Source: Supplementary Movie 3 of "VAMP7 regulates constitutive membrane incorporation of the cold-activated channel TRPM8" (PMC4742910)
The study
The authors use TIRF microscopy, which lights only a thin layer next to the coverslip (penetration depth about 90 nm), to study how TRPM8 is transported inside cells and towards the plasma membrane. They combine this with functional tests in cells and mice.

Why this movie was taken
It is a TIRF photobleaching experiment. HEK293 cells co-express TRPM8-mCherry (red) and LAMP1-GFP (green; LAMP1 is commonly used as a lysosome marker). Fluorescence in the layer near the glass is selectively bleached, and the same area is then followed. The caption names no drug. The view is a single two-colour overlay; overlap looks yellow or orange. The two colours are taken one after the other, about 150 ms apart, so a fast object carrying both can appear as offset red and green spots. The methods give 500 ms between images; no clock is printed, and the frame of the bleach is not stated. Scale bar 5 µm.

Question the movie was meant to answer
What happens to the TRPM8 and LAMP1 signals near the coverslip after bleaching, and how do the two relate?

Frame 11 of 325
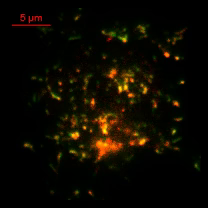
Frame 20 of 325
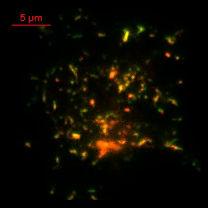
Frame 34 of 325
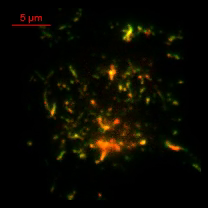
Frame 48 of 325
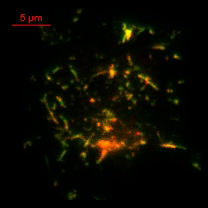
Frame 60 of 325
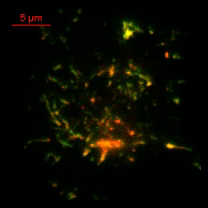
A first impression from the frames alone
Some anchored sites refill after bleaching while another stays empty. Seen: before bleaching, a bright double-marked body sits at the top edge, a TRPM8-rich spot recurs at upper right, and a TRPM8-rich body with a curved process sits midway to the reservoir. Afterwards, bright carriers return within about 1 µm of the first two from the earliest images, and a cluster rebuilds at the top. No comparable persistent body returns at the third site in the sampled frames through 325. Inference: the first two may be fixed docking or microtubule-end sites with fast carrier turnover. The third may be a stable organelle that stays in place, dark, with little exchange. Incomplete bleaching at the edge is an alternative.

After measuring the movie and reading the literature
Refilled and empty spots fit chance
After bleaching, fresh carriers gathered at one bright spot on the cell edge and did not rebuild one inner body, but across the cell's 40 brightest old spots the mix of refilled and empty ones is what randomly chosen places at the same depth would give.

The claim needs three tests. Old sites should refill more than matched places; refilled and empty sites should form more extremes than chance; and microtubules or an unbleached organelle marker should explain them. The first two came out against it. The third cannot be run.

Of the 40 brightest pre-bleach sites in this one cell, 1 is in the top 5% for its depth late in the recording, where chance gives 2, and 11 are in the lowest quarter, where chance gives 10. The spread is that of random draws. Occupancy within about 1 µm is 0.47 against 0.50 expected. The site called empty is at the 80th-93rd percentile by peak contrast for its depth; it is empty only compared with its own past. A weak early memory may remain (0.60-0.62 against 0.5), and controls over long gaps are also weak, so a small effect is not excluded.

What is seen is narrower. At the top edge, signal doubled before the bleach, was nearly gone in the first three post-bleach images and was rebuilt by separate carriers from about frame 80. It is among the brightest edge areas afterwards. This is one site, picked after seeing it.

The upper-right spot was already at full displayed brightness in the first post-bleach image, about 1 µm from its old position, and faded after frame 215. Refilling was not seen to start; a surviving carrier explains it as well. The paper's control leaves about 14% of signal after bleaching.

The inner body was immobile before and was not rebuilt. A faint spot stays 4-5 pixels away, with less red than before, rises a little and then fades. A dark body in place is possible; so is departure during the unrecorded bleach.

Brightness cannot be compared across the bleach because noise scaling differs. In the VAMP7 bleach movie old sites refill modestly as a group, but without two classes.

The source paper reports microtubule-dependent recovery in aggregate and the same recovery rate from centre to edge for VAMP7; Fig 3c shows a structure reappearing in place, undiscussed. The nearest opened paper, PMC2952625, already describes TRPM8 particles stopping at defined places; PMC6605799 describes secretion hotspots. What is left is one rebuilt cluster and one unrebuilt body in one cell. Docking, microtubule ends and slow exchange are untested.

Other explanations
A. General fixed docking or microtubule-end sites (about 10%): for, top site; paper shows nocodazole blocks recovery. Against, 1 of 40 sites in the top 5% late versus 2 expected.
B. A single real hub at the top edge with no general rule (about 40%; compatible with the best explanation): for, brightening before, empty at 76-78, rebuilt, upper 1.1% of edge-matched positions by mean. Against, 1 site chosen after the fact; other sites near it are also busy.
C. Incomplete bleaching or survivors: upper right about 45%, top under 10%. For, full brightness in the first image; about 14-16% TIRF signal left in Supplementary Fig 5. Against for the top, R 2.6 at 76-78.
D. Third body moved or left the layer during the unrecorded bleach gap (about 35%): for, remnant 4-5 px off, R/G mostly 0.5-1.5 versus about 2 before. Against, immobile in all 50 pre-bleach frames.
E. Third body in place, dark, little exchange (about 50%): for, immobility before and a fixed fading remnant. Against, the same offset and colour change; the remnant rises modestly (R 5 to 18) around frames 148-172, which pure decay does not predict.
F. Misregistration creates the group null (about 10%): a (-1,+1) shift leaves it at chance, but local errors of several px cannot be excluded and would hide a weak 0.5 µm effect.

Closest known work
PMC2952625 (Veliz 2010, opened, selected passages), nearest: TRPM8-EGFP particles in HEK-293T/F-11 by TIRF stop at 'defined places', staying 2-8 s in 0.4-0.8 µm domains; some are stationary. Same channel and stopping; differs in having no bleach-and-refill of a given place. PMC4742910 (source, opened): same movie, recovery reported in aggregate. PMC6605799 (Fourriere 2019, opened, selected passages): secretion hotspots next to focal adhesions, silent zones elsewhere; differs in cargo and has adhesion labels. PMC12077462 (opened, only the abstract returned): VAMP7-dependent amphisome secretion at focal adhesions. PMC5399970, PMC3423385, PMC13703789 (abstracts only): cortical microtubule attachment and exocytosis; GLUT4 fusion near microtubules; peripheral lysosomes at focal adhesions. Left as new: only one rebuilt edge cluster beside one unrebuilt inner body, in 1 cell, not beyond chance as a pattern.

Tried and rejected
Scale-bar registration (+3,+2) and a (-2,-5) shift that would align the upper-right and third remnants: both correlate worse than near-zero shifts. Comparing brightness across the bleach: rejected. General refilling: tested four ways. Two classes of site: rejected, percentile spread equals chance. Third site as unusually empty: rejected. Positive controls: pre->pre local percentile 0.78, post->post 0.61, unbleached movie 0.63, pre->post 0.54-0.62. The across-bleach control over a similar time gap is itself weak (post->post edge-matched at 8 px: obs 2.38 vs null 2.31, p 0.32), so a modest site memory could be missed. Could not be run: comparison with microtubules, adhesions or an unbleached organelle marker; other cells of the LAMP1 bleach experiment (only one movie). Searches 18, 28, 33 found no paper on refilling of individual TRPM8/LAMP1 sites.

